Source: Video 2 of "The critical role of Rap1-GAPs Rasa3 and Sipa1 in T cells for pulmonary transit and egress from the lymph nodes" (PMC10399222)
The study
The authors delete two proteins that inactivate the small GTPase Rap1, Rasa3 and Sipa1, in mouse T cells (double knockout, DKO; Sipa1 is knocked out in the whole donor mouse) and test how this affects T-cell trafficking through blood, lung and lymph nodes. Rap1 activates integrins such as LFA1.

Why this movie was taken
To look at T-cell behaviour in the medullary sinus region, where T cells can leave the node. Labelled wild-type (WT, green) and DKO (red) T cells were transferred together into recipient mice. A day later, fluorescent anti-LYVE1 antibody was injected into the footpad to mark lymphatic sinuses (blue); nodes were removed 2 h later and imaged as warm, perfused explants by two-photon microscopy. Single panel, 2D projection, one frame per 15.2 s, clock in mm:ss (00:00 to 15:12). Circles mark tracked cells and lines their tracks (green WT, pink-red DKO); not every cell is tracked. Scale bar 50 µm.

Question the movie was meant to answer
How do WT and DKO T cells move, and where do they go, relative to the lymphatic sinuses?

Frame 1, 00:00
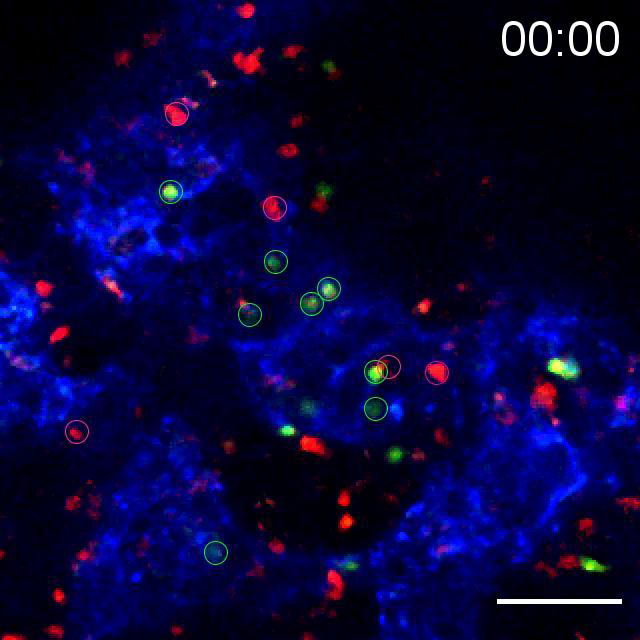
This is the medullary exit region of a lymph node, where LYVE1-bearing endothelium lines branching sinuses that drain toward the efferent lymph. In lymph nodes generally, T cells crawl through the tissue between sinuses, probe the sinus wall and cross it in response to S1P through S1PR1, while CCR7 signals favour staying. Rap1-GTP switches on LFA1, which grips ICAM1; Rasa3 and Sipa1 return Rap1 to its inactive state so that grip can be released. Without both, DKO cells may adhere too long, so the experiment asks whether they still crawl, cross the wall and leave, or are held in the tissue or on the sinus lining.

A day after transfer, both genotypes have reached this region. LYVE1 marks patchy, interconnected sinuses around unlabelled areas, probably medullary cords, and WT and DKO cells occupy both territories, some rounded and others elongated as crawling cells often are. More DKO than WT cells are visible, but without the input ratio and whole-node counts this cannot be read as retention. Because depth is projected, overlap with LYVE1 does not prove that a cell is inside a sinus. Motility and crossing cannot yet be judged; WT and DKO cells lying close together offer a comparison in shared surroundings.

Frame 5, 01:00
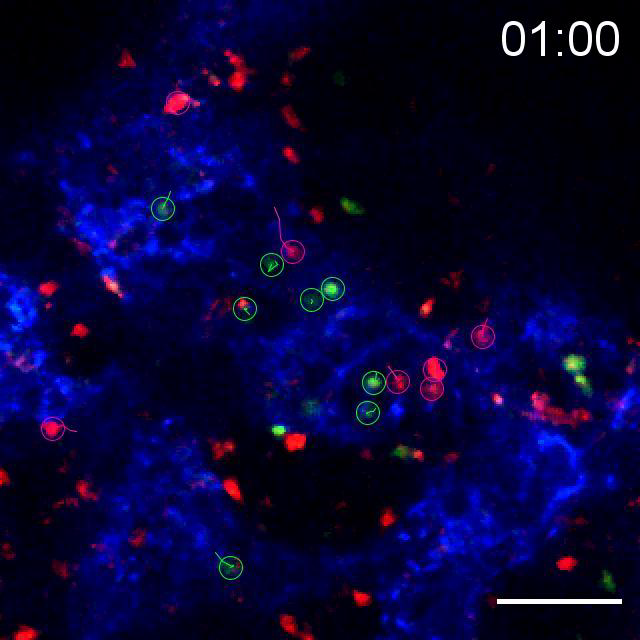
Loss of Rasa3 and Sipa1 has not frozen these T cells: some DKO cells crawl while others barely advance, so whatever adhesion they have does not hold them all. In lymph nodes T cells also move partly without integrin anchorage (PMC4865483), so crawling alone does not show that LFA1 is being released. LYVE1-positive sinuses hold their place, so the displacements are cell motility rather than tissue drift. One DKO cell travels about 19 µm through weakly LYVE1-labelled tissue between sinus patches, slowing as it nears a WT cell. Another moves about 10 µm, while one in the central LYVE1-rich area stays almost put. WT cells vary too: one over a bright sinus patch and one lower in the node move about 7–9 µm, whereas a central group mainly jiggles or reverses, as probing or confined cells may do.

Beside a curved sinus border, a rounded DKO cell stretches out, suggesting a lagging attachment or a squeeze through a tight space, unless two cells overlap. Newly tracked DKO cells probably entered the imaged depth. No wall crossing is clear, and one minute cannot establish a genotype difference.

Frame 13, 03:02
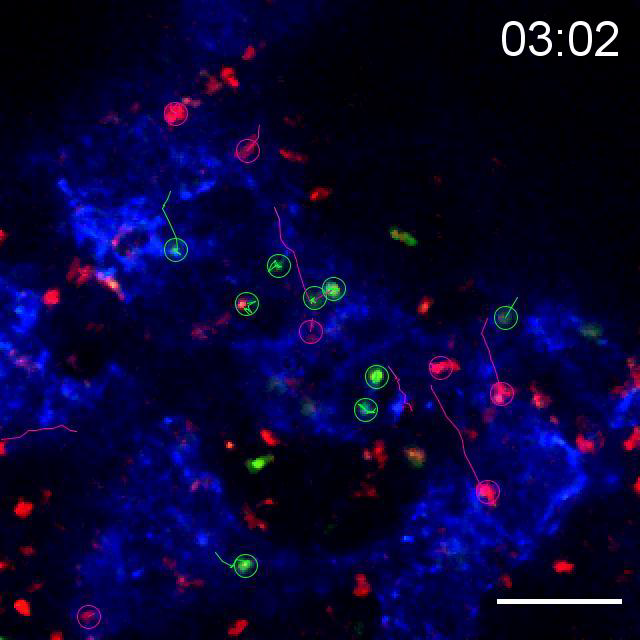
Genotype does not neatly divide moving cells from stationary ones: both WT and DKO populations mix fast travel with arrest, so losing Rasa3 and Sipa1 leaves some cells able to run. One DKO cell leaves a nearly stationary DKO neighbour and covers about 47 µm in two minutes, ending over the LYVE1-rich sinus. Two others advance about 33 and 24 µm; the first passes directly over parked WT cells without stopping there. Such directed travel probably reflects crawling along the sinus lining or through adjacent tissue, though slow lumenal flow could contribute.

A WT cell runs about 17 µm to the margin of a bright sinus patch in under a minute, then halts, while an untracked WT cell crosses LYVE1-poor tissue at a similar average pace to the 24-µm DKO cell, about 24 µm in two minutes. The central WT group still wobbles within a few micrometres, suggesting local confinement or adhesion. No crossing is resolved in projection. The DKO "stretch" noted earlier was probably two overlapping cells, which have since separated.

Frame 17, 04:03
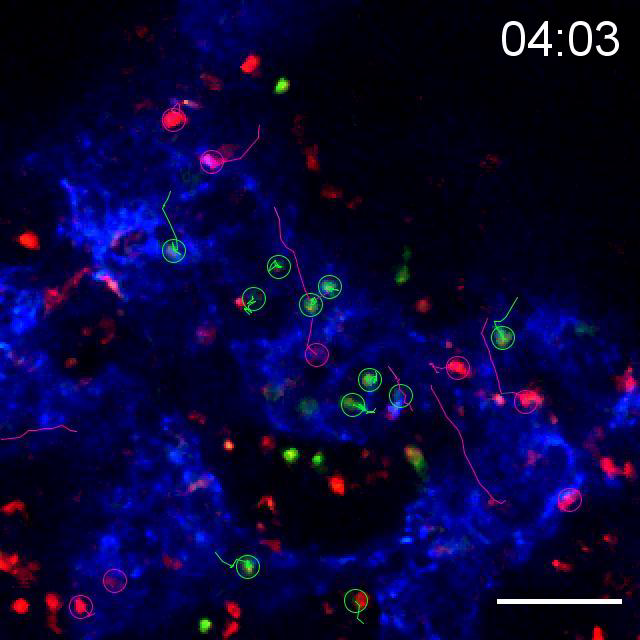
DKO cells keep turning over between running and stopping, so losing Rasa3 and Sipa1 does not lock them to either the sinus or the cord. The fast DKO runner brakes over the LYVE1-rich sinus, dims and disappears from the track set, so it probably moved out of the imaged depth; entry into the sinus is possible but not shown. A separate DKO cell brightens at the strongly labelled sinus border, probably arriving from another depth, and shifts only a few micrometres. Another DKO cell crawls about 15 µm onto the LYVE1-positive territory.

Along one sinus border, DKO signal draws out into a streak about 23 µm long, which may be a stretched cell held at its rear, or several cells overlapping.

WT cells show the same mix: one turns and travels about 11 µm, the central group still wobbles, and the earlier runner remains halted at its sinus margin. In the LYVE1-poor cord, a WT and a DKO cell overlap briefly, then separate, showing no lasting contact.

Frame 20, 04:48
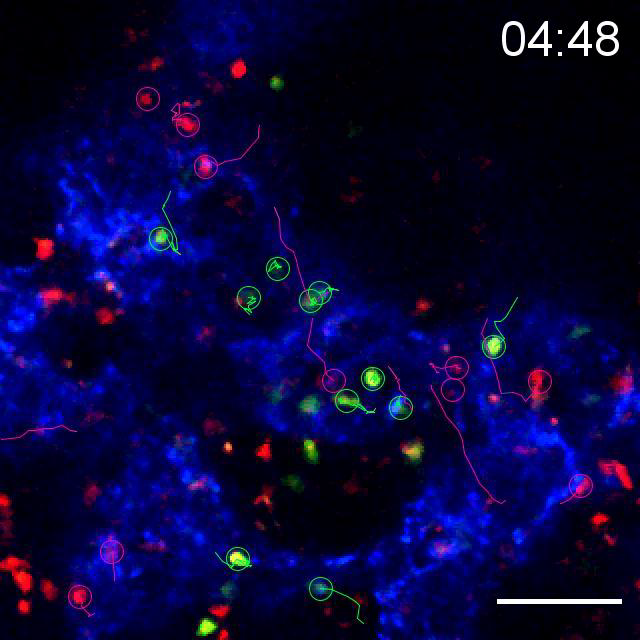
Crawling T cells of both genotypes keep switching between movement and pauses, and changing direction, so an arrest at a sinus need not commit a cell to exit. The WT cell halted at the bright sinus margin backs up about 7 µm along its own path, as a probing cell might. Another WT cell speeds up and covers about 15 µm toward LYVE1-positive tissue.

Among DKO cells, the central one resumes crawling and goes about 13 µm over the sinus, another advances about 12 µm through LYVE1-positive territory, and one slides about 7 µm along the bright sinus border. That last movement suggests its grip on the lining, if it touches it, can turn over without Rasa3 and Sipa1. The long DKO streak has resolved into compact, separate signals, making overlapping cells likelier than one persistently tethered cell.

In the LYVE1-poor cord, a DKO cell fades while a WT cell dims, probably moving in depth; no crossing is resolved. Near the cord's edge, a drawn-out WT signal becomes compact while still overlapping DKO signal, perhaps a retracting tail.

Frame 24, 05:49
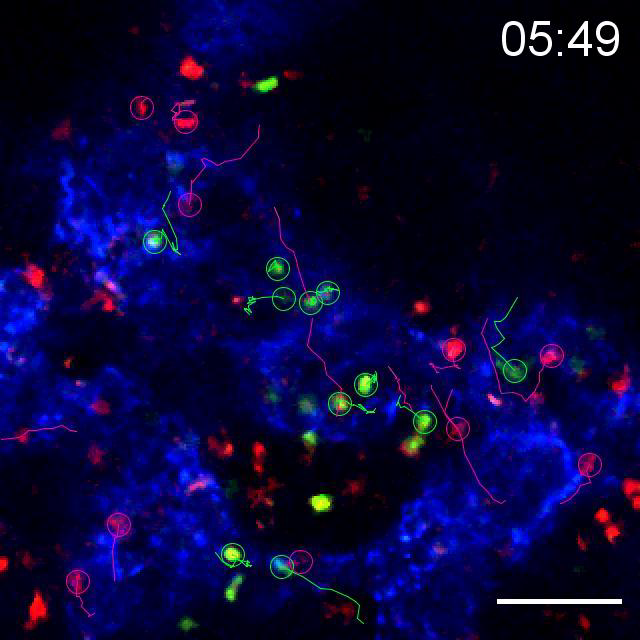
Crawling WT and DKO cells continue to leave pauses independently, so slow movement reflects a temporary state in at least some cells. One WT cell from the wobbling central group breaks away and runs about 14 µm past its neighbours, weakening the idea that the whole group was lastingly confined. Another WT cell covers about 18 µm along the lower sinus margin, while the WT cell that had backed up at the bright sinus margin stays close to where it stopped.

Among DKO cells, one turns and crawls about 17 µm while dimming, another goes about 16 µm through LYVE1-positive territory, and the one at the bright sinus border advances about 9 µm more. Absence of both Rap1 inactivators therefore does not hold these cells in place, though integrin release itself is not shown.

The central DKO runner reaches a parked WT cell, and its marker drops out while the two signals overlap, so contact or passage at a different depth are both possible. In the LYVE1-poor cord, the WT cell that had dimmed brightens again about 13 µm away, supporting movement in depth; it remains over the cord. Sinus entry remains unproven.

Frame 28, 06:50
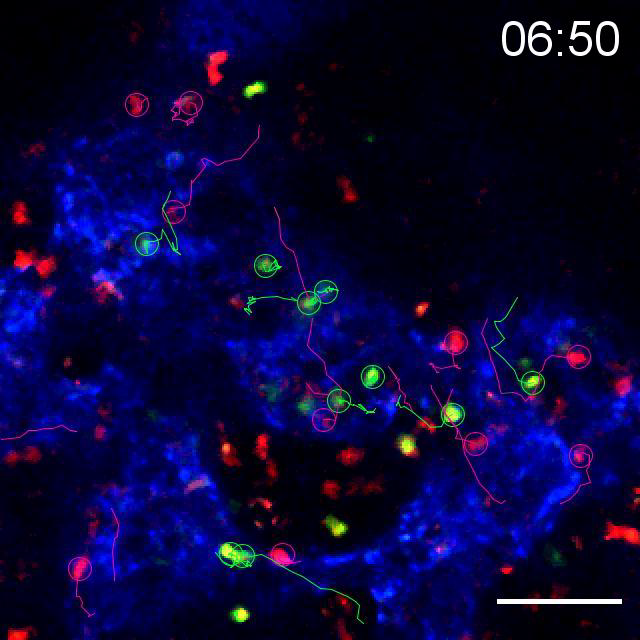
WT and DKO cells keep using the same routes, which suggests that local structure steers them more than genotype does. Along the lower sinus margin, the WT runner goes about 16 µm and ends overlapping a slow WT cell, while a DKO cell moves about 8 µm in the same direction behind it, brightening. A shared crawling path is likely, although slow flow could also align them. Near the LYVE1-rich region, a WT and a DKO cell pass within a cell width, then diverge after moving about 12 and 9 µm.

The DKO runner comes out on the far side of the parked central WT cell, and a second faint DKO cell leaves on another side, while the WT cell does not move. That argues against a stable contact with either; the DKO cells may have passed above or below it. The breakaway WT cell's track ends beside its neighbours, so its fate is unclear.

In the cord, a nearly parked WT cell elongates, then shifts about 8 µm in 30 s, as when motility resumes. The DKO cell at the bright sinus border slows and turns. No crossing is resolved.

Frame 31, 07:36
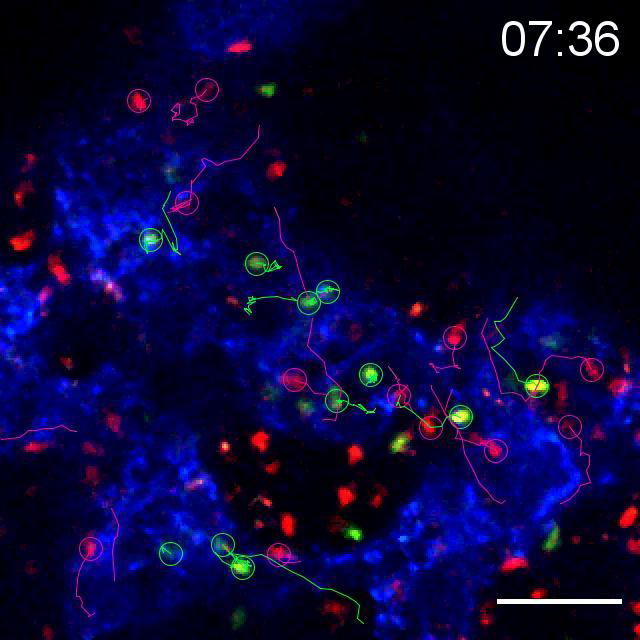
Pauses continue to give way to crawling in cells of both genotypes, and the DKO cell at the bright sinus border gives the clearest case. After slowing and turning, it moves off about 12 µm around the curved LYVE1-positive border, dimming as if changing depth. It was not held there without Rasa3 and Sipa1, though whether it touches the lining or lies inside is unresolved.

Another DKO cell that had been circling in a small area near the upper tissue heads out about 9 µm, so its confinement was temporary. A third, which had run toward the sinus, backs up about 6 µm, like the WT cell that reversed earlier.

In the LYVE1-poor cord, several faint DKO signals brighten and sharpen within a few micrometres of where they were, so DKO cells there probably come up from deeper tissue rather than in from the sinus; a shift in focus could add to this.

The overlapping WT cells at the lower sinus margin draw about 12 µm apart, arguing against a lasting bond; the DKO cell behind them has nearly stopped, which weakens the case for flow carrying them together. Two DKO cells become visible along a WT cell's earlier path, consistent with a shared route. The central WT group barely moves. No crossing is resolved.

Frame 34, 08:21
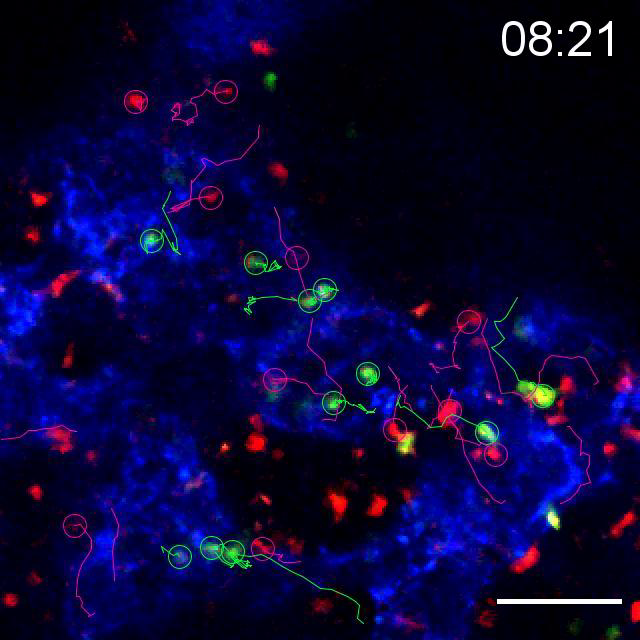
Crawling T cells of both genotypes now move toward, along and away from the sinuses, so nearness to a LYVE1-positive wall does not fix a cell's next step. One DKO cell, after a pause, moves about 14 µm from LYVE1-rich tissue to the cord's edge, mostly in a quick burst, and comes to lie beside a WT cell. The DKO cell that had begun backing up reverses a further 10 µm or so. Both fit probing followed by adhesion release that does not strictly need Rasa3 and Sipa1.

A WT cell travels about 12 µm to a nearly parked DKO cell, again on a shared route. At the lower sinus margin, WT and DKO cells bunch up from opposite sides, further weakening flow as the driver. An untracked WT cell brightens at the strongly labelled sinus border, probably arriving from another depth, while a cord WT cell vanishes. The DKO cell last followed around that border loses its track, so its exit remains unproven.

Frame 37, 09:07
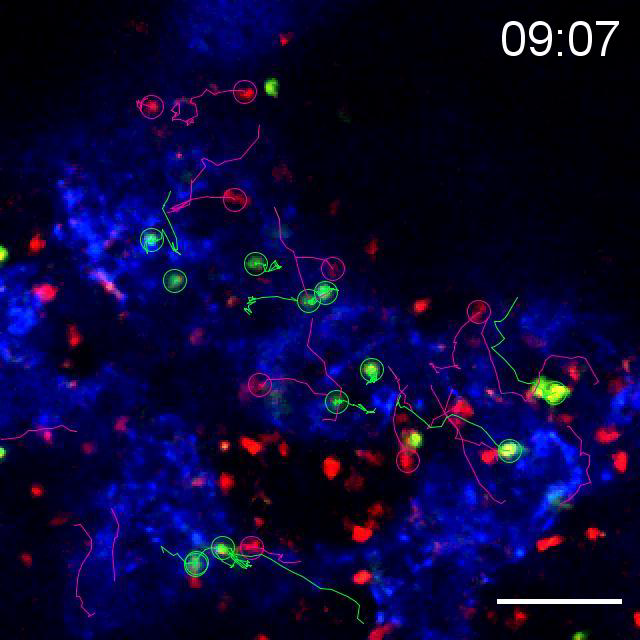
Crawling T cells of both genotypes keep breaking off close encounters, so meeting another cell or reaching a border does not hold them. The DKO cell that had stopped beside a WT cell at the cord's edge first overlaps it, then pulls clear and moves about 14 µm in all, away from LYVE1-rich tissue. The reversing DKO cell retreats another 10 µm. A dim DKO cell near the central WT group turns sharply and travels about 15 µm in 45 s, so rapid crawling remains possible without Rasa3 and Sipa1, while those WT cells stay almost parked.

One WT cell passes a DKO cell and advances about 11 µm toward the bright sinus patch. The WT cell at the strongly labelled border dims abruptly; weak signal then shifts about 9 µm along the LYVE1-positive wall. That could be a cell moving deeper, perhaps into the sinus, or a different cell, so entry is unproven. Along the lower margin, WT cells crowd closer together.

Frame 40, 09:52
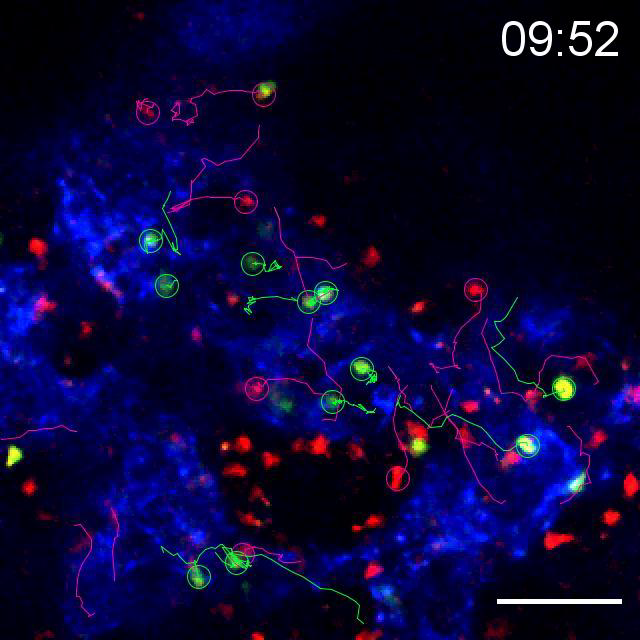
A WT cell at the strongly labelled sinus border now brightens and draws out along the LYVE1-positive wall. It has advanced about 8 µm along the border since the last note, as a cell crawling on the lining might. This renewed brightness argues against a one-way descent into the sinus when its signal dimmed earlier, provided it is the same cell. Which side of the wall it occupies is unresolved.

At the opposite edge of the same patch, another WT cell moves about 7 µm onto the bright LYVE1 signal, with a DKO cell following some 8–9 µm over a similar path. Both genotypes can therefore approach this wall, though neither visibly crosses.

Other DKO cells crawl away: one goes about 8 µm into the LYVE1-poor cord, and another about 9 µm farther from the sinus. At the lower margin, a WT cell turns back about 8 µm and overlaps a DKO cell, loosening the WT crowd. The central WT group stays nearly parked.

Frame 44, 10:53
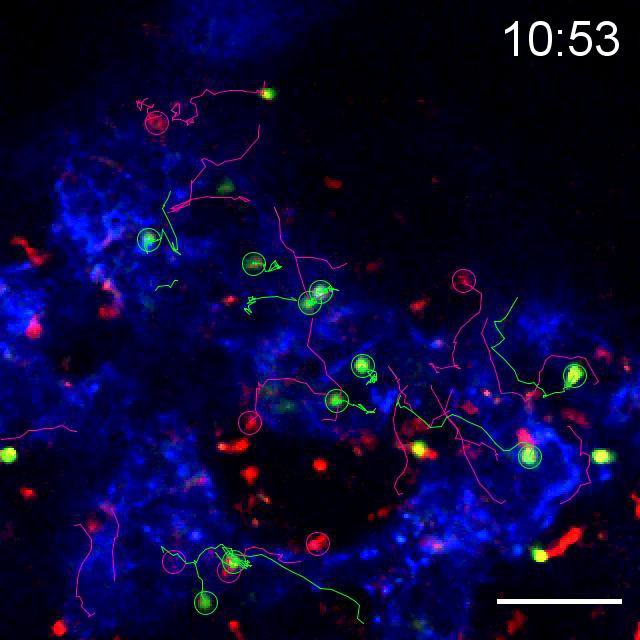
The WT cell crawling along the strongly labelled sinus border now lets go. After dimming as it slides a few micrometres farther, it rounds up, brightens and moves off sideways, ending about 15 µm from its starting point in LYVE1-poor territory. Probing followed by adhesion release fits; entry into LYVE1-marked territory does not, although the unlabelled side could be cord or lumen.

On the patch's other edge, the following DKO cell slips about 11 µm around the nearly halted WT cell, so it was not held there. Another DKO cell crawls steadily about 14 µm from LYVE1-positive tissue to the cord's edge, and a WT cell leaves the lower margin by about 11 µm. Departure from sinus-associated territory is thus open to both genotypes.

Near the border's lower end, a WT cell brightens into view, probably from another depth, beside a DKO streak about 16 µm long; two DKO cells were close there just before, so overlap may explain it. Several tracked cells fade, but no crossing is resolved.

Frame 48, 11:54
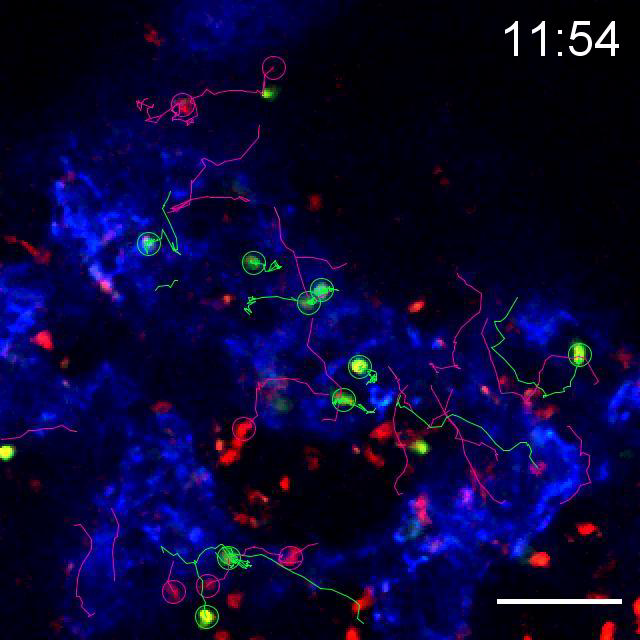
WT and DKO cells now use the same spot on the strongly labelled sinus patch, one after the other, the closest thing so far to a shared exit site. The WT cell there slides a few micrometres toward the curved LYVE1-rich band, dims and loses its track. A DKO cell just behind it stretches along the same path for about 15 µm, reaches the place it left and also weakens. Descent into the sinus would look like this, but so would crawling deeper outside it. If this is a portal, DKO cells can evidently reach it.

Other cells turn away: the WT cell near the patch retreats about 9 µm, and the one that left the opposite border fades farther out. The DKO streak has split into two cells about 23 µm apart, confirming overlap rather than tethering.

At the lower margin, one DKO cell pulls about 10 µm clear of a WT cell while another approaches by about 12 µm. The central WT group stays nearly parked.

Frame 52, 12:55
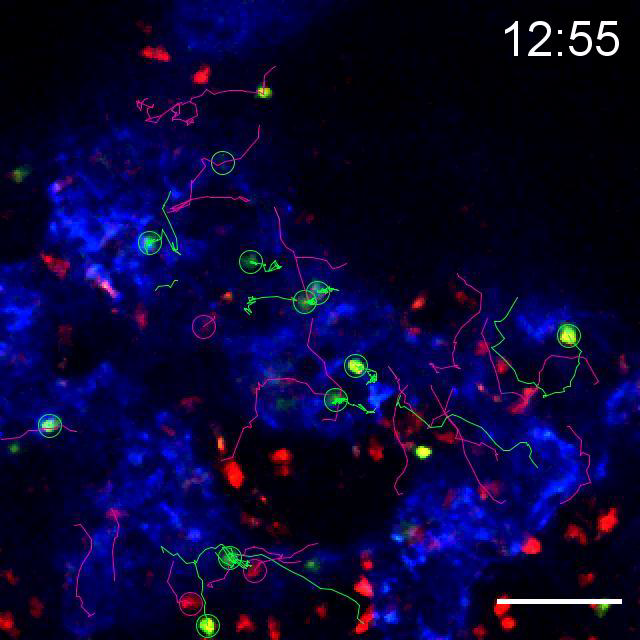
Crawling T cells of both genotypes continue to choose between sinus-associated and cord territory without any genotype-specific arrest. At the possible exit site by the curved LYVE1-rich band, neither the WT nor the DKO cell that faded there becomes visible again. This is compatible with sinus entry, but equally with crawling out of the imaged depth. Nearby, DKO signal advances about 9 µm through LYVE1-rich tissue along an earlier DKO path.

The DKO cell that had reached the cord's edge goes about 15 µm farther and loses its track among other DKO cells, so some DKO cells turn inward rather than leave. Over LYVE1-positive tissue, a WT cell appears on an earlier DKO route, again suggesting shared paths.

A WT cell elongates, then rounds up about 9 µm away beside a LYVE1-positive patch, resembling pulling up a trailing rear. At the lower margin, DKO cells move about 15 and 8 µm toward slow WT cells. The central WT group stays nearly parked.

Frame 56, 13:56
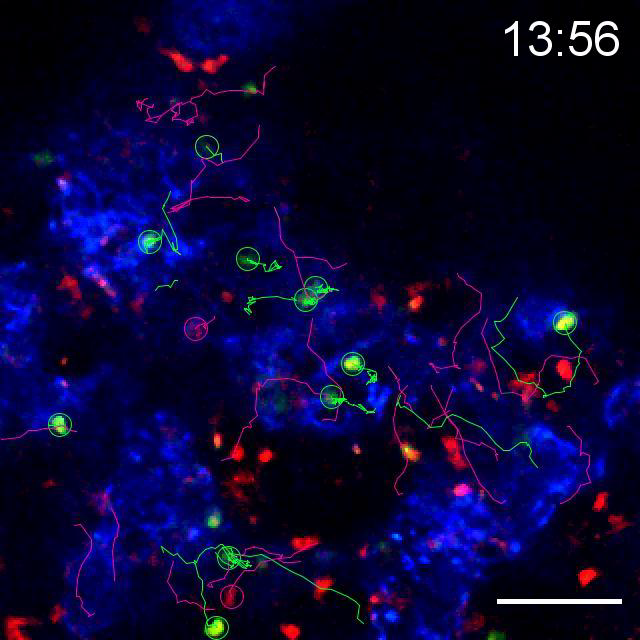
T cells of both genotypes keep arriving beside each other and slipping out of view, so the region is a busy crossroads rather than a one-way exit.

At the lower margin, one DKO cell that had reached the parked WT cells breaks off and crawls about 14 µm away, while the other goes about 9 µm toward a slow WT cell, dimming as it nears it. Their release from these positions does not need Rasa3 and Sipa1.

In the cord, a WT cell shifts about 6 µm, dims steadily and overlaps DKO signal, which fits contact, a passing neighbour or descent. At the cord's opposite edge a WT cell brightens over LYVE1-positive tissue. Elsewhere, a DKO cell brightens over the LYVE1-rich patch while staying within a few micrometres, and another brightens on a path earlier cells used; all three probably rise from another depth.

Two DKO cells near the upper tissue stretch and draw closer together, so elongation is not peculiar to the sinus wall. The central WT group stays nearly parked. No crossing is resolved.

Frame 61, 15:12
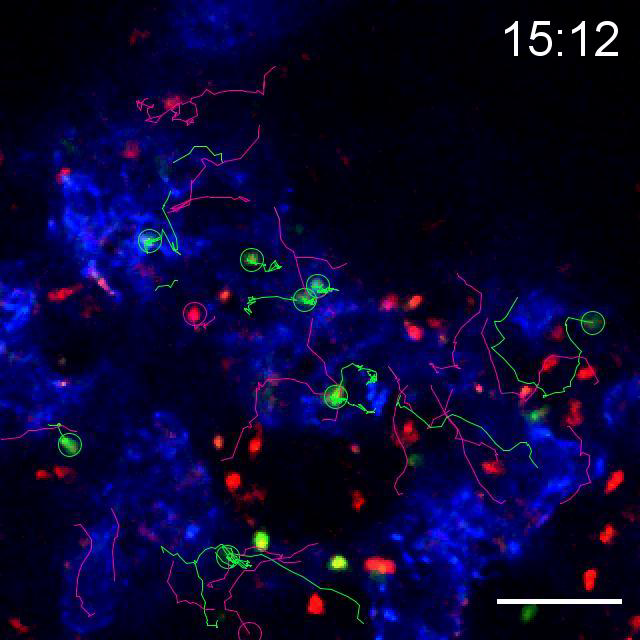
Both genotypes end the movie still crawling, stopping and changing depth, so losing Rasa3 and Sipa1 causes no obvious lock onto the sinus or in the cord. One long-parked central WT cell breaks away and covers about 15 µm, mostly in the last 45 s, until it overlaps another WT cell; its arrest was temporary, while other central WT cells stay put. The WT cell on the bright sinus patch pauses, then slides about 12 µm off it, dimming.

Along the lower cord border, two WT cells brighten, probably rising from depth: one almost in place, with DKO signal brightening nearby, the other while crawling about 7 µm from the margin into the cord. A DKO cell passes a WT cell and crawls about 16 µm in all; that WT cell then vanishes. The WT–DKO overlap in the cord has come apart, arguing against stable contact. WT signal also brightens by the curved LYVE1-rich band, but whether that cell is returning is unknown.

Neither genotype is seen crossing a wall, so these 15 minutes support shared motility and access to sinus-associated territory, not equal exit rates.

